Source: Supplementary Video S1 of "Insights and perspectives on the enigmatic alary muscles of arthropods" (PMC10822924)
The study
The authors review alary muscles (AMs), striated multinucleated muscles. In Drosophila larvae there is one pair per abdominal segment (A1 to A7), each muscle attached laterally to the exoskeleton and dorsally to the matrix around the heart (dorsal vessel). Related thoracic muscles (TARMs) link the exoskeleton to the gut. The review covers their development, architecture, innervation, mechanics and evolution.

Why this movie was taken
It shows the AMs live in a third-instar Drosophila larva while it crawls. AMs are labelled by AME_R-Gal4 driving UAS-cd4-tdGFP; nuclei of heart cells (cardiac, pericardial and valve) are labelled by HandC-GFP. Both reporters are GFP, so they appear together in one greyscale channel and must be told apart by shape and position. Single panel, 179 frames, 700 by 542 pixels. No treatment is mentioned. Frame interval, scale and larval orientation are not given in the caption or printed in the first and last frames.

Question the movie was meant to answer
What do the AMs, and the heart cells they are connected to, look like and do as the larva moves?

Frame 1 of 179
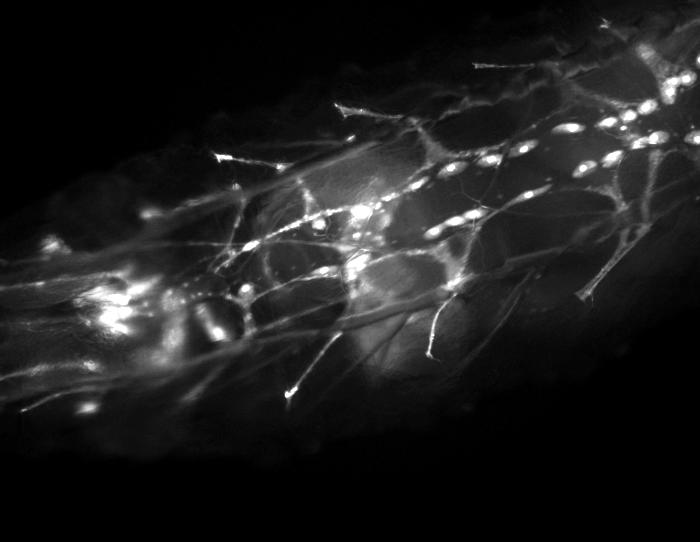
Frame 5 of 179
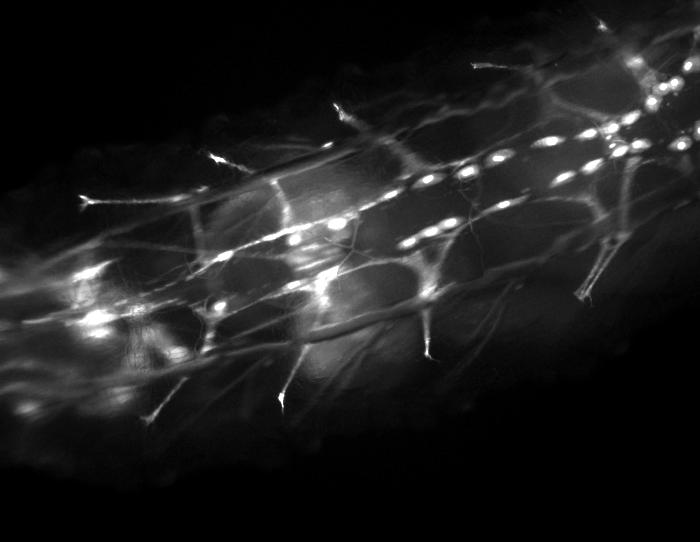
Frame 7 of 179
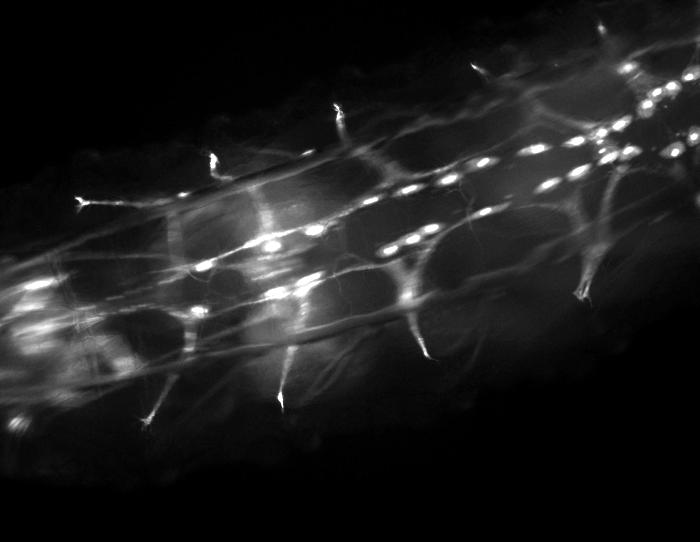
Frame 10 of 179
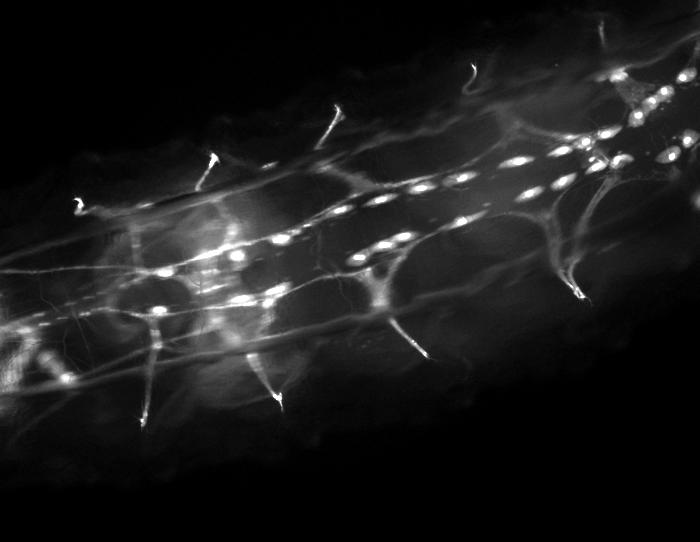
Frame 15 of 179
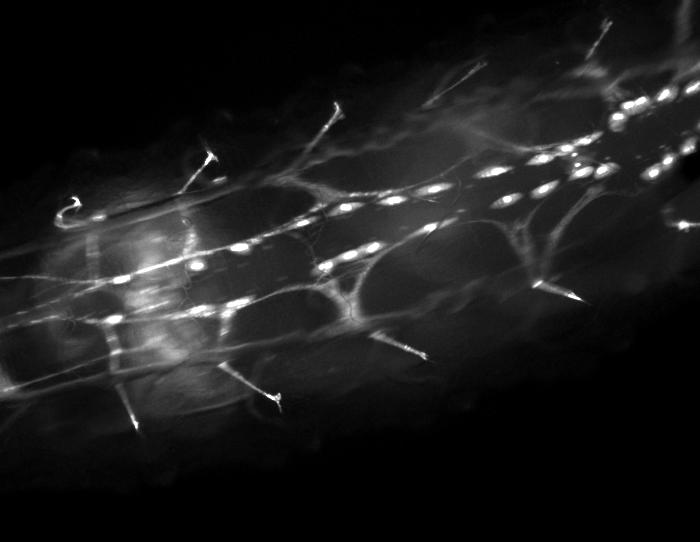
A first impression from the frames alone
Each heart slide looks like 'pull first, push later': the front of the heart leads before the tail visibly drives it. Seen: in all three slides (about 1-20, 76-85, 129-142) the front heart cells and blurred anterior tissue initially move farthest past nearly fixed mid-body anchors while the rear lags. Only later do the rear anchors advance and the last cells crowd forward (15-20, 81-85, 138-142). Established: in crawling larvae viscera can move ahead of the body-wall wave, usually described as a piston driven with the tail. Inference: the heart may first be drawn by anterior visceral traction or front-segment re-lengthening and only then pushed from behind. The stretch gradient reverses within one slide, and it repeats, which a simple tail piston does not predict. The tail is partly out of view or defocused early in strides 1 and 2, so a hidden earlier tail contraction is possible.

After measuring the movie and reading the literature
Front of larval heart moves most in each slide
In each of three forward slides of one crawling fly larva the front of the heart at first moves farther than the rear, and in two of the three the rear half then shortens to less than its starting length, but whether the front is pulled before the tail acts cannot be told because neither the head nor the tail tip is in view when a slide begins.

Whether the front heart moves before the tail cannot be tested in this movie: the tail tip enters view only at about frame 137 of the third slide, and head and tail tip are never seen together. 'Pull first, push later' stays untested as a cause.

What is seen is a gradient. The larva crawls to the left, its heart slung between paired alary muscles fixed to the body wall. In 3 of 3 slides the front heart at first travels farther than the rear: 86 against 41 px, 61 against 31, and 67 against 18, using only tracks that passed a forward-backward check. The space between mid and rear heart grows in 3 of 3 slides. It then shrinks below its starting length in 2 of 3; in stride 1 it stays stretched (+34 to +25), so the reversal is not general. Stride 1 begins mid-motion, which limits its baseline.

The order of onset does not support the first reader. Only stride 2 starts from rest, and there front and mid heart start together (9 and 9 px at frame 76) while the rear lags (4). A dark landmark in the tail starts at the same frames. In stride 3 the front is already moving when the slide begins. It leads every visible tail landmark at frame 133, which favours the first reader; then front and tail speed up in the same interval, 134-135, which does not. Stride 1 has no clear front-to-rear lag.

My reading, about 55% and inferred, is that ordinary stride phases overlap: front organs advance as the previous wave ends and the head extends, then head and tail piston the viscera, with the rear heart held until its own segments move. Anterior anchors are still swinging in 2 of 3 slides. Stride 2 counts against this, because its visible anterior anchor had nearly stopped by about frame 71 and the front still outran the rear. Front traction and a hidden tail-tip contraction remain open, about 20% each. A lower lobe beside the heart ran ahead of it in stride 2, but the upper lobe did not.

The nearest paper I opened defines a phase from mouth unhooking to tail contraction, with posterior longitudinal muscles active; a model paper moves head and tail together. Neither follows the heart. The source review says only that organs move asynchronously with the wall; Figures 2, 3 and 4 show no crawling. Left as new is the heart's displacement gradient and length change in one larva; the uninspected Heckscher 2012 and Bataille 2020 may already hold it.

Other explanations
1. Front traction first, tail push later (about 20%). For: gradient in 3 of 3 slides; front ahead of every visible tail landmark in stride 3 at 133; in stride 2 a lower glowing lobe at about 53 px at frame 77 against about 16 for heart. Against: no front-before-mid onset in stride 2; tail spot starts at the same frames; upper lobe in stride 2 and upper lobe in stride 1 do not lead. Untested: head position, force, silencing.
2. Hidden tail-tip contraction first (about 20%). For: deep tail landmarks lead the last anchors (25 and 24 against 8-10), so the visible wall underestimates tail motion. Against: nothing measured; tip out of view until about 137.
3. Artefact: drift, dropped frames or defocus (under 5%). Anchors stay near-fixed while the heart moves, speeds stay high after the 134-135 jump, no repeated frames.
4. Active AM contraction: untestable here, no activity reporter; the paper suggests passive deformation.

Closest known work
Nearest opened: PMC10409504 (passages), eLife 2023. Same: between waves, a phase runs from mouth unhooking to tail contraction, posterior longitudinal muscles contract in it, and the centre of mass moves in pistoning with head extension and tail contraction. Differs: body wall and muscles, no heart displacement or length.
PMC9199175 (passages): piston model, head and tail move concurrently. No organs.
PMC10822924 (source): organs asynchronous with the wall, no order.
PMC6624193, PMC11265794, PMC3156121, passages only: no heart or gut displacement in what I read.
Left as new: a measured front-to-rear displacement gradient of the heart (3 of 3 slides) and rear-half stretch then shortening (2 of 3) in one larva. Heckscher 2012 and Bataille 2020 did not turn up in my searches (the one id tried, from memory, was not in the open collection), so they may already contain this. Caterpillar visceral pistoning (Simon 2010) is from memory and was not found.

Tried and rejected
Onset of front heart in stride 3 (about frame 126): rejected, front already moving. Tail-tip silhouette: clipped before about 137. Stride-2 dark spot by template failed at 78-80; its left edge used instead. Tracks with forward-backward error of 4 px or more dropped: rear 1 of 5, 2 of 5, 2 of 4; stride-2 front 1 of 4; both stride-2 anchors. Slipped stride-2 g300 and stride-1 'brain' tracks not used. My first report gave the strain reversal as general from strides 2 and 3 alone; measuring stride 1 narrowed it to 2 of 3. Gut lead by a lobe: held only for lower lobes (stride 2 and early stride 1), not the upper ones.

